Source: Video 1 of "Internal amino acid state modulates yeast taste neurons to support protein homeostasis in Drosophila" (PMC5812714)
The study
The authors silence and image gustatory receptor neurons (GRNs) of adult Drosophila melanogaster to find which take part in yeast feeding, and test how diet and mating affect them.

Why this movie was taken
It is an example trial of two-photon calcium imaging in an awake, head-fixed fly. Ir76b-GAL4 drives GCaMP6s (brighter when calcium rises) in GRNs; their axons are imaged in the subesophageal zone of the brain. Upper panel: greyscale average z-projections of 31 planes; the white outline is the AMS1 region of one hemisphere, innervated by taste peg GRNs. Lower panel: mean ΔF/F0 inside the outline, drawn over time. Liquid yeast (10% in the methods) is put on the labellum at the blue line and removed at the orange line. Playback is 10x real time; a volume takes about 0.5 s. No clock or scale bar; the methods give a 235 × 117 µm field. The legend does not state this fly's diet.

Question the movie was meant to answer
Does GCaMP6s fluorescence in the GRN axons change in relation to yeast contact with the labellum, and if so where and when?

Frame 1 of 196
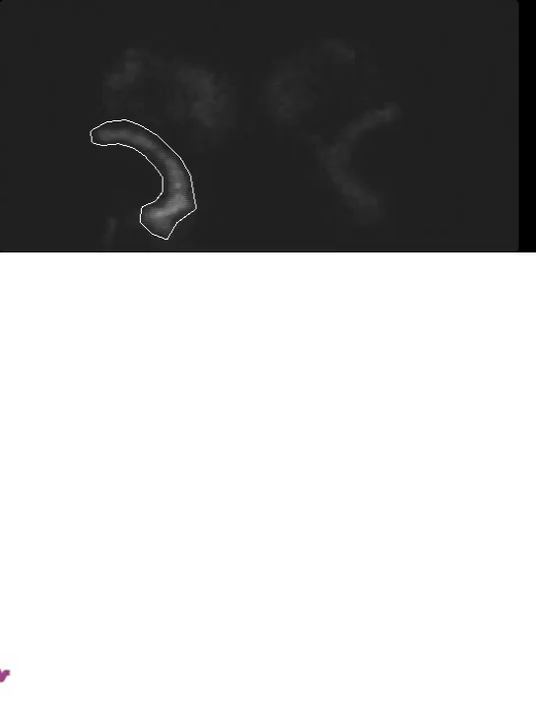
Gustatory receptor neurons carry taste from the fly's labellum straight into the brain: their dendrites sit in bristles and in taste pegs between the pseudotracheae, and their axons end in the subesophageal zone. Ir76b, an ionotropic receptor usually regarded as a co-receptor, marks several of these classes, so GCaMP6s here reports calcium in a mixed population sorted by where the axons terminate. Taste peg axons fill AMS1, the outlined curved arbor. The fainter, broader arbors beyond it on both sides of the midline are probably the terminals of labellar bristle neurons. When a tastant opens receptor channels, the neuron depolarises and fires, and calcium enters its terminals, where it drives transmitter release onto feeding circuits. Pegs are normally exposed when the labellar lobes open on food, so they are well placed to sustain feeding once it has begun. The experiment asks whether yeast contact excites these axons.

At this moment the system is at rest: the ΔF/F0 trace has barely started and no application line has appeared. The outlined axons are dim but traceable, and the matching arbor in the other hemisphere is fainter. That difference at rest could reflect expression, depth or tilt of the brain, so it need not mean unequal activity.

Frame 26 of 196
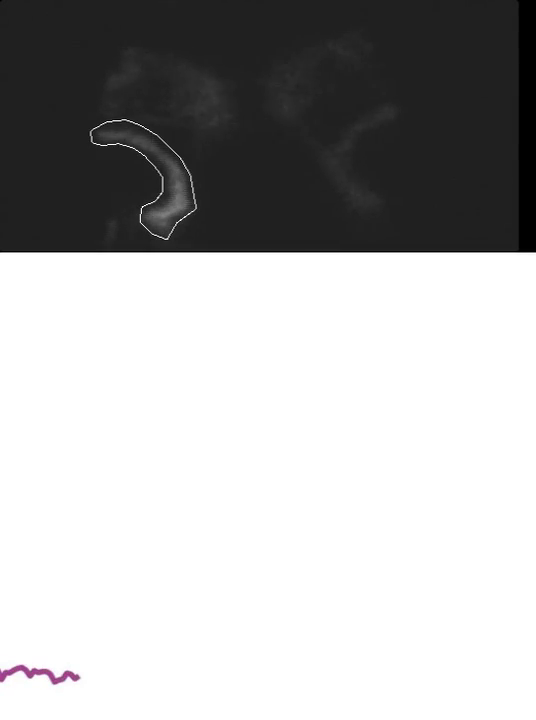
The taste peg axons stay at rest: with no yeast yet on the labellum, calcium in AMS1 holds a steady low level, and the ΔF/F0 trace only wobbles around its starting value with no sustained rise or decline. The fainter arbors around it and in the other hemisphere also show no lasting brightening, so no labelled class is visibly bursting spontaneously.

This does not mean the neurons are silent. Gustatory neurons in flies can fire at low rates without a tastant, and ΔF/F0 hides any constant firing in its baseline. GCaMP6s is also slow and each volume takes about half a second, so isolated spikes would blur together. The wobble is probably a mix of noise, slight brain movement in the awake fly and perhaps some sparse firing. The flat baseline gives a stable reference against which a response to yeast contact can be judged.

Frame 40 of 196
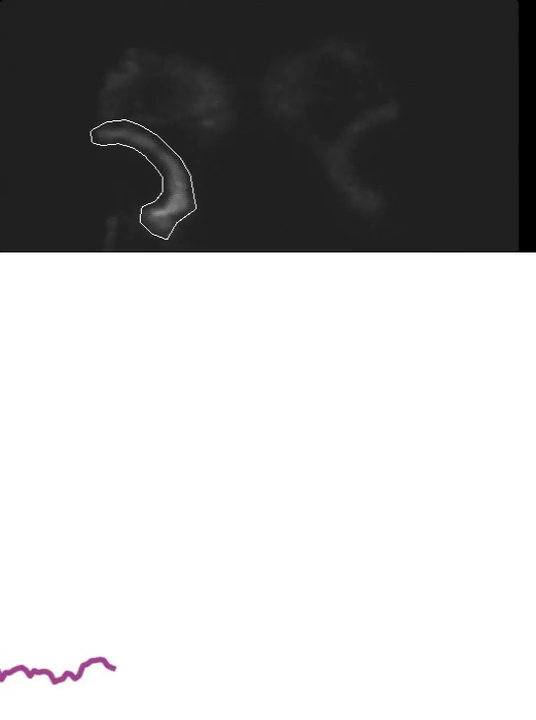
The taste peg axons are still at their pre-stimulus level, since no application line has appeared. Mean ΔF/F0 in AMS1 creeps up to slightly above its earlier wobble, levels off and is already turning down. Without yeast on the labellum, this small excursion cannot be a taste response. The outlined arbor keeps nearly the same brightness and pattern along its length, so there is no strong calcium influx into its terminals.

Brain movement probably contributes: the arbor in the other hemisphere and the broader ones beyond it change shape back and forth, as if tissue were moving within the imaged volume, perhaps because the awake fly is moving its proboscis or pumping. A little spontaneous firing in the pegs could add to it, and one averaged trace cannot separate the two. The baseline is therefore less flat than the previous note suggested, and a yeast response should clearly exceed this drift.

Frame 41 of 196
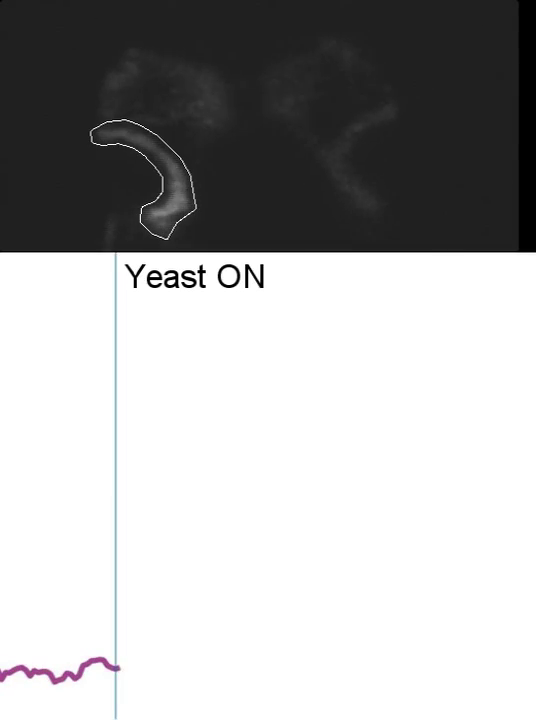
Yeast is now marked as reaching the labellum, but the taste peg axons have not yet visibly responded. Mean ΔF/F0 in AMS1 has eased down from its small pre-stimulus bump and is level where it crosses the application line, and the outlined arbor is no brighter than just before. The other labelled arbors show no clear brightening either, only slight changes in shape like those seen before yeast.

The lack of an immediate jump does not rule out excitation. Dissolved yeast compounds must first enter the pore of each peg and reach the dendrite, and the lobes may need to open for the pegs to be wetted. In other insect taste neurons, firing starts within a fraction of a second of contact, but GCaMP6s rises more slowly and each volume averages about half a second. The first sample at contact is therefore probably too early to show calcium entry, and serves best as the last baseline point.

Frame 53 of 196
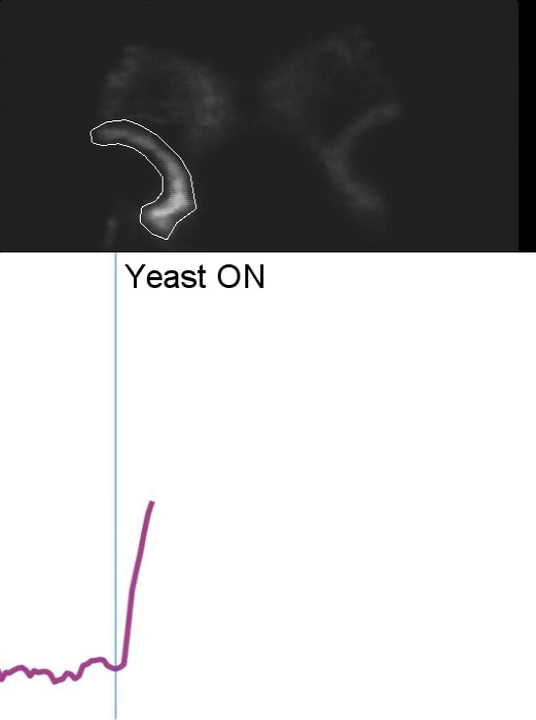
Yeast contact excites the taste peg axons. About one volume after the application line, calcium starts climbing in AMS1, steepest over the first few volumes, then more slowly but without levelling off. The rise is already many times larger than the pre-stimulus drift, and the outlined arbor brightens in place, so brain movement is an unlikely cause. Its thick, bent end leads, gaining about 70% over rest while the thin lateral limb has gained only about 30%. The matching arbor in the other hemisphere brightens by a similar fraction, as expected if pegs on both labellar lobes are wetted. The broader arbors also brighten on both sides, by roughly half, almost as soon as AMS1. They start dimmer, so the gain is easy to miss, but other labelled neurons, probably in taste bristles, seem to respond too.

Probably, yeast compounds open receptor channels in the dendrites, and the resulting spikes let calcium into the terminals. The slower second phase could be a firing burst adapting while GCaMP6s still accumulates signal. Touch or water could contribute, and this trial cannot exclude them. In other flies, AMS1 peg axons responded to carbonated solutions but not to other tastants applied to the proboscis (PMC6185939), which makes liquid contact alone less likely for AMS1. Some Ir76b-GAL4 bristle neurons are water cells (PMC6181562), so water remains a good candidate for the broader arbors.

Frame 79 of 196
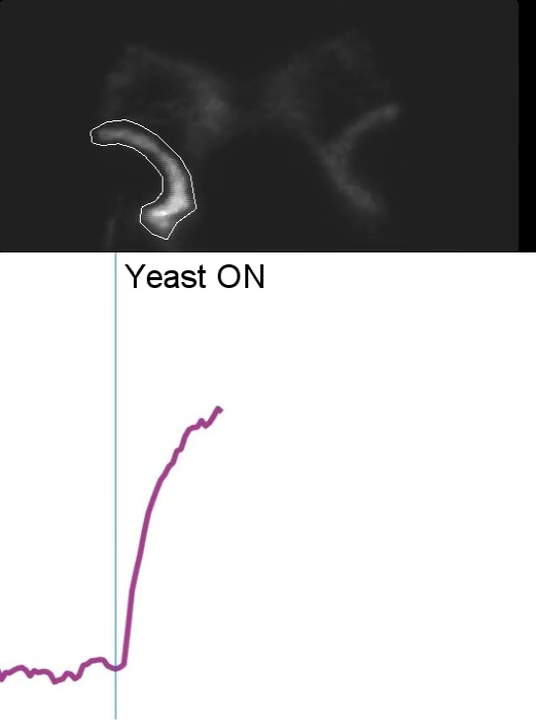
The taste peg axons stay excited for as long as yeast remains on the labellum. Calcium in AMS1 keeps climbing but ever more slowly: mean ΔF/F0 ends at roughly one and a half times its height in the last note, with a brief levelling before it edges up again. Those late wiggles are no larger than the baseline wobble, so they need not reflect changes in firing.

A single burst at contact should by now have let the signal fall, because GCaMP6s typically decays within a few seconds. The pegs are therefore probably still firing, with the slowing reflecting calcium entry nearing balance with removal, partial adaptation or indicator saturation. This persistence also argues against a touch transient alone, though not against a sustained response to water.

The opposite AMS1 arbor brightens further. The broader arbors split: their medial parts, on both sides, climb to about 75% above rest, and a faint bridge across the midline lights up between them, while the lateral part on the outlined side loses much of its early gain. Dark tissue just as close to the outlined arbor stays dark, so this is not its glow spreading. Medial terminals of other labelled neurons are probably active too, although the changing outline of these arbors means tissue movement may add to the picture.

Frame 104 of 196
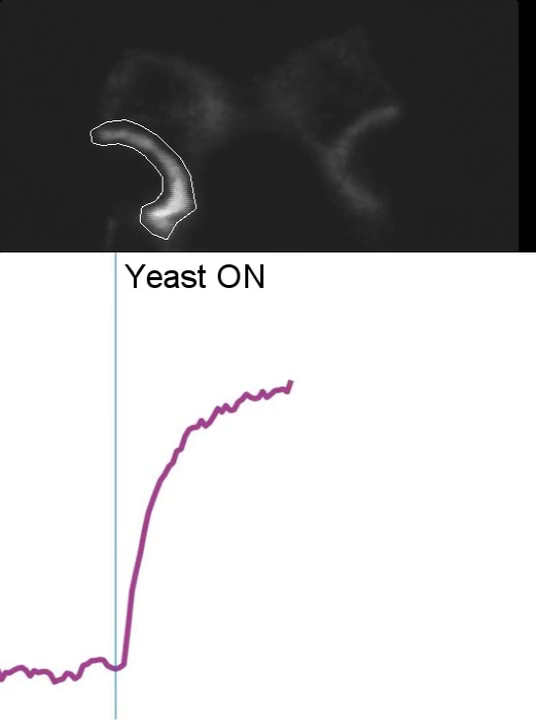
The taste peg axons have settled close to a plateau, with calcium entry and clearance now nearly balanced while yeast stays on the labellum. Mean ΔF/F0 in AMS1 gains only about another tenth of its height over this interval, in small steps, and the final uptick is no bigger than the earlier wiggles. The brightness pattern along the outlined arbor holds, and the opposite AMS1 arbor also stays lit.

No decline is visible, so the pegs are probably still firing with little net adaptation, although indicator saturation could hide a modest fall in rate. The residual creep is slower than GCaMP6s kinetics alone would readily explain; gradual wetting of more pegs or slow calcium build-up in the terminals are possible causes.

The medial parts of the broader arbors hold a plateau too, at about 70% above rest on both sides, and the midline bridge stays lit. Sustained activity is therefore strongest in AMS1 but not confined to it. The lateral part on the outlined side has sunk back to its resting level, so its early gain was transient, through adaptation or because tissue moved. Removing the yeast will test how much of this depends on continued contact.

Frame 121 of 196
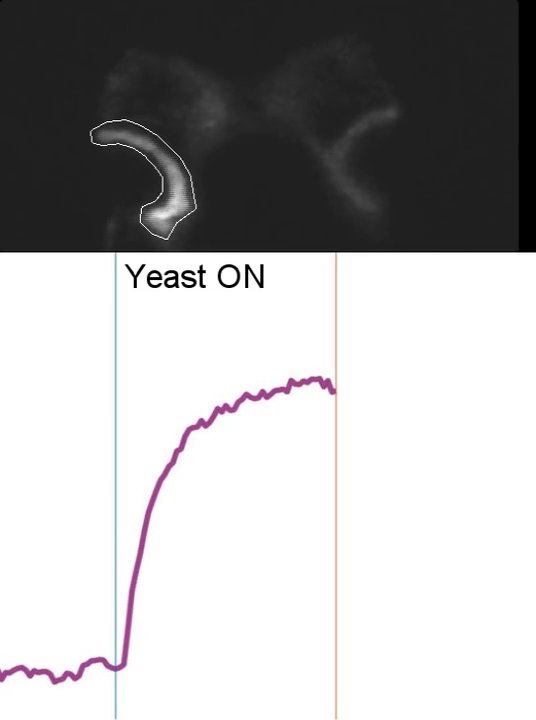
The taste peg axons hold their high calcium right up to yeast removal, which is only now being marked. Mean ΔF/F0 in AMS1 reaches its highest level and flattens, so the slow creep of the last interval has ended. The signal then dips by a few percent just before the removal line. That dip is about as large as the resting wobble, and the arbor keeps its brightness pattern, so it is not clearly the start of recovery. Slight tissue movement, a small drop in firing or liquid starting to pull away could each produce it.

The response has thus lasted the whole contact, about 27 s if each new image is one volume of half a second, with little net adaptation visible. The opposite AMS1 arbor stays lit, and the medial broader arbors with their midline bridge also keep their raised level, so other labelled neurons probably remain active alongside the pegs. Even if firing stops at once, GCaMP6s should fall over seconds, because calcium must be cleared and released from the indicator. Yeast residue in the pseudotracheae could slow it further.

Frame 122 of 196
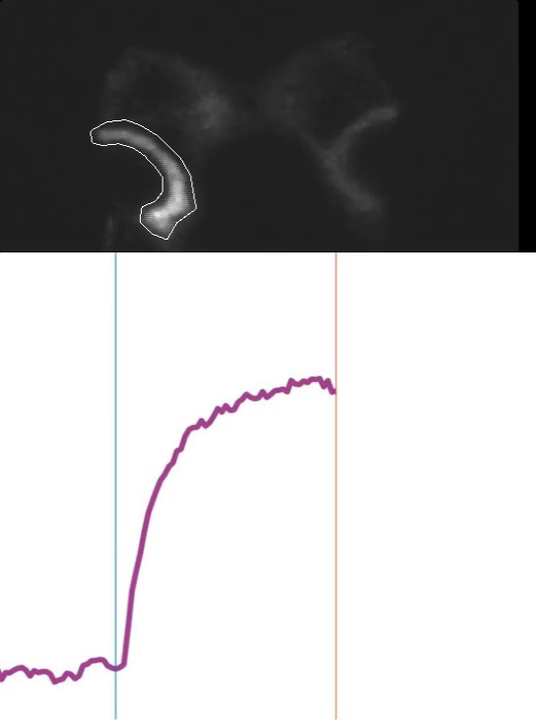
Yeast has now been marked as off the labellum, but calcium in the taste peg axons has not yet visibly fallen. The contact label is gone, while mean ΔF/F0 in AMS1 sits at the removal line at essentially its last value, close to its peak. The outlined arbor stays bright. The small change in texture at its thick end is no more than the usual flicker between neighbouring frames, and the opposite AMS1 arbor also remains visible.

This interval is too short to test whether the response depends on contact. Even if the pegs stopped firing at once, calcium would still have to be pumped out of the terminals and unbind from GCaMP6s, which typically takes seconds. Tastant left around the pegs could also keep some neurons firing. This point therefore serves as the starting level for judging recovery: a prompt, steady fall would support dependence on contact, while a lasting plateau would suggest residual yeast or persistent firing.

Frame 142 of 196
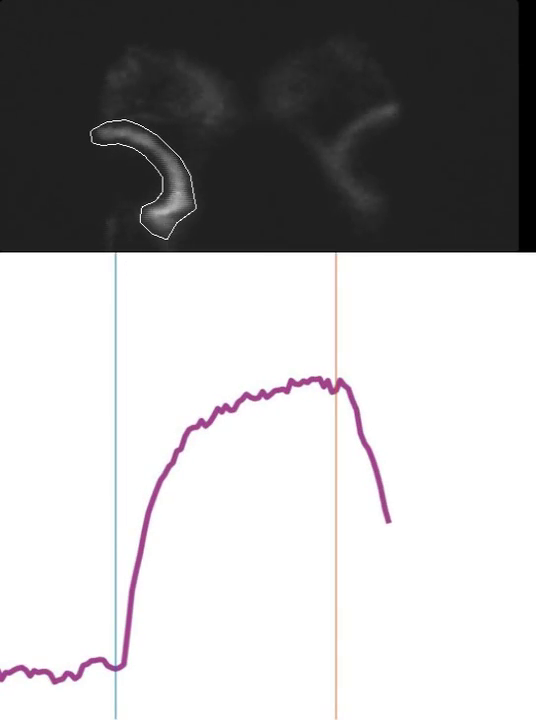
The taste peg axons are recovering now that yeast is gone. After removal, mean ΔF/F0 in AMS1 first ticks back up and lingers for a volume or two, so the dip just before removal was fluctuation, not early recovery. It then drops steadily, and about half of the response is already lost. The thick end, which led the rise, also leads the fall, while the thin lateral limb keeps more of its signal. The opposite AMS1 arbor dims more slowly but with the same order, its end matching the thick one falling first.

The medial broader arbors and the midline bridge brighten briefly just after removal, then fall: the bridge loses about half of its gain and the medial parts about a third of their short-lived peak. The brief rise comes as the arbors shift shape, so movement as the drop is withdrawn may cause it.

This supports dependence on continued contact and argues against lasting firing after yeast leaves. As firing falls, terminals probably clear calcium faster than it enters, and GCaMP6s releases it slowly, so the fall lags removal and is slower than the initial rise. The decline has not yet slowed as a simple exponential would; pegs drying out or losing residual yeast at different times, or relief from indicator saturation, could explain that. Loss of water or touch would also fit.

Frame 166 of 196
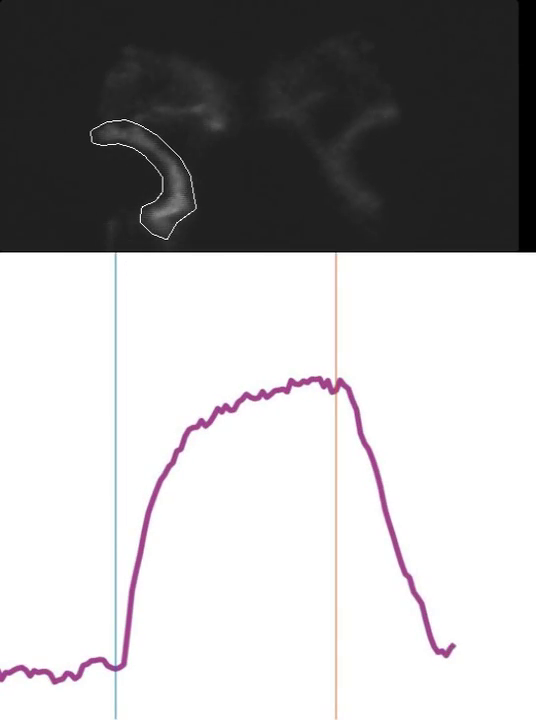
The taste peg axons have returned almost to rest: mean ΔF/F0 in AMS1 keeps falling, with brief hesitations, until about nine-tenths or more of the response is gone, then levels off just above its pre-yeast value. The thick end is already at rest, so the remainder lies in the arc and the thin lateral limb. The opposite AMS1 arbor lags, still holding about two-fifths of its gain. The main response is therefore reversible and depends on the stimulus being present.

The fall stays fairly straight until near the end, which fits firing tapering off as residual yeast leaves the pegs, while calcium clearance and slow GCaMP6s set a lower limit on recovery time.

The medial broader arbors also keep falling at first, and the midline bridge fades. Then, roughly 12 s after removal, a thin process sharpens quickly along the edge of the broader arbor facing AMS1, ending in a bright spot at its medial corner, with a fainter counterpart across the midline. A faint line was already traceable there before yeast. Another labelled class may be activated after removal, but movement bringing different axons into the imaged volume could equally explain it. The process runs close to the lateral limb of AMS1, so it might add slightly to the trace.

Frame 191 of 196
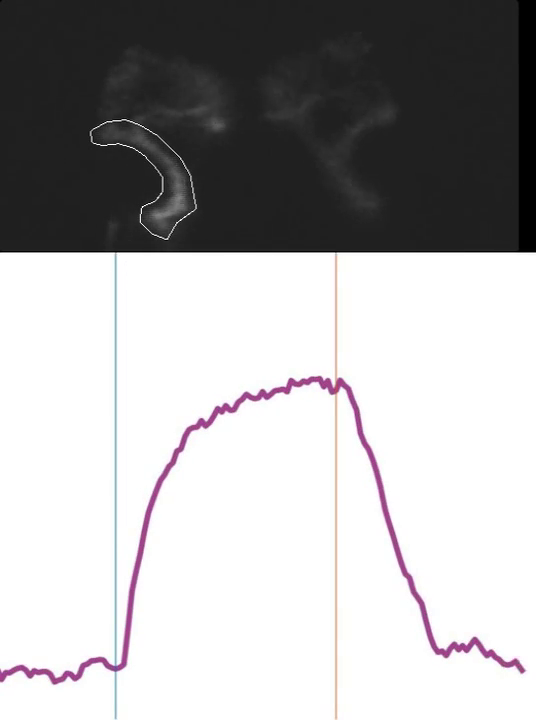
The outlined taste peg axons complete their recovery: calcium in AMS1 stays slightly raised for several volumes, makes a small bump no bigger than the resting wobble, then drifts down into the pre-yeast range. The outlined arbor is dim again but keeps its resting pattern, still brightest at its thick end.

The low shoulder comes from the arc and thin lateral limb, because the thick end is already at rest. Slower calcium clearance there, a few pegs still firing on residual yeast, or light from the nearby thin process could each hold it up. Bleaching has left no more than a few percent deficit.

The rest of the labelled tissue does not return to its starting state. The opposite AMS1 arbor stays nearly half brighter than before yeast, about a third of its response, and the medial broader arbors, which had been falling, have risen again and now look different from rest, with the thin process and bright spot still present on both sides. Lasting displacement of part of the brain would change several arbors together in this way and is probably involved, although continuing activity in the opposite pegs or another labelled class remains possible. This trial ties outlined peg activity to contact, but without a water control it cannot show that yeast taste is the cause.

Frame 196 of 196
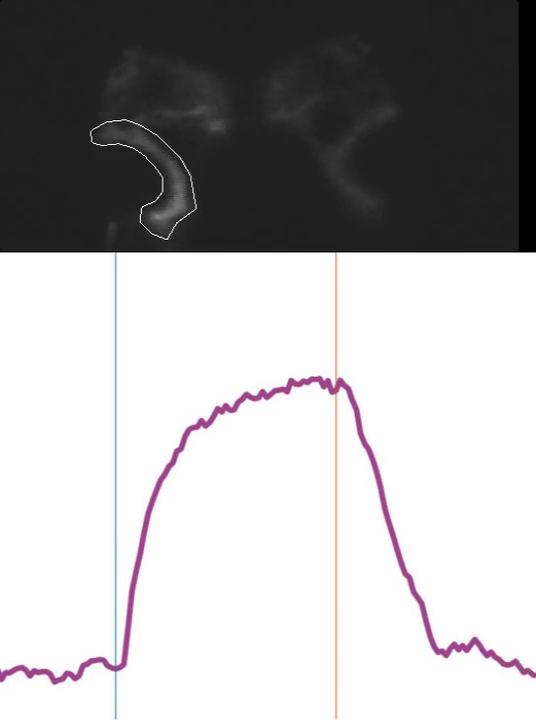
The outlined taste peg axons are back at rest: mean ΔF/F0 in AMS1 slips a little further and ends within its pre-yeast range, while the arbor shows no brightness change beyond ordinary flicker. The low shoulder after the main fall has therefore cleared, leaving no sign of lasting firing or a stored calcium load in these terminals.

Over the whole trial, peg calcium rises soon after yeast reaches the labellum, stays high throughout contact and falls only after removal. The change is largest in the two AMS1 arbors, but the medial broader arbors and a bridge across the midline also brightened during contact and dimmed at first after it, so the pegs were probably not the only labelled neurons responding. That pattern fits sustained firing driven by the stimulus, which could keep exciting feeding circuits while food is present. One fly and one trial cannot separate yeast taste from water or touch, nor show an effect on feeding.

The medial process and its bright spot are still present, and the opposite AMS1 arbor and broader arbors remain brighter than before yeast. The outlined pegs' recovery does not explain them; displaced tissue, or activity in another labelled class, both remain possible.

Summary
Gustatory receptor neurons in the labellum's taste pegs send axons to AMS1 in the subesophageal zone, where calcium entry triggers transmitter release. GCaMP6s reports that calcium, and so indirectly firing. The movie has no clock; if each new image is one half-second volume, three file frames span about 1 s and contact lasts about 27 s.

From frames 1 to 41 the AMS1 axons rest, with only small drift. Yeast arrives at about frame 41. Calcium climbs within a few frames, passes half its peak near frame 52, then rises more slowly to a plateau by about frames 104–121. The opposite AMS1 arbor brightens too, as do the broader arbors, probably labellar bristle terminals; their medial parts and a bridge across the midline stay lit through contact. After removal at about frame 121 the AMS1 signal lingers briefly, halves by about frame 142, is nearly gone by frame 166 and is within its resting range by frame 196. Peg neurons probably fire throughout contact and stop as stimulus leaves, a pattern suited to sustaining feeding, although no behaviour is shown.

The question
Yes: GCaMP6s fluorescence in the AMS1 axons changes with yeast contact. It rises just after application (frames 41–53), stays high during contact (frames 79–121) and falls after removal (frames 142–196). The rise far exceeds resting drift. Measured outside the trace, the opposite AMS1 arbor gains a similar fraction (about 150%, against about 120% in the outlined one) but recovers more slowly and still holds about a third of its gain at the end. The medial broader arbors gain about 70% on both sides for the whole contact, then fall until about frame 154, before a later change in the image.

The movie answers where and when clearly for the outlined AMS1, in one fly and one trial. It answers less clearly for other classes, because their arbors change shape and overlap. It does not show that yeast taste is the cause, because there is no water or touch control. In other flies, AMS1 peg axons responded to carbonated solutions but not to other tastants (PMC6185939), so liquid contact alone is less likely for the pegs, and carbon dioxide in the yeast is one possible stimulus. Ir76b-GAL4 labels many neurons of all the main labellar classes, including water cells (PMC6181562), so the broader response could have several causes.

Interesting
1. The response is not confined to AMS1. The medial broader arbors and midline bridge follow contact, while equally close dark tissue stays dark, so light spreading from AMS1 is unlikely. Confidence is high that they brighten, moderate that it is calcium and not partly movement. Test with class-specific drivers, a calcium-insensitive co-label and water trials.

2. A thin process with a bright spot sharpens beside the broader arbor from about frame 158 and persists to frame 196, with a fainter counterpart across the midline; a faint line was there before yeast. It could be another class activated after removal, or tissue displacement, which would also help explain why the opposite AMS1 arbor stays bright. Confidence is high that it appears, low on cause. Test with a co-label, separate planes and repeated trials.

3. Peg calcium does not visibly decline during contact. Firing may adapt little, or indicator saturation or gradual wetting may hide adaptation. Confidence is high for the plateau, moderate for sustained firing. Test with peg recordings, a lower-affinity indicator and diluted yeast.

4. Recovery starts after a short lag, is nearly straight, and takes longer to halve (about 21 frames, 7 s) than the onset takes to reach half (about 11 frames, 4 s). The thick end of the outlined AMS1 leads both rise and fall, and the thin lateral limb lags. Pegs wetted and cleared at different times, or different calcium handling along the arbor, could explain this. Confidence is moderate for the order, low on cause. Test by rinsing the labellum, or by brief optogenetic activation to measure decay without tastant.

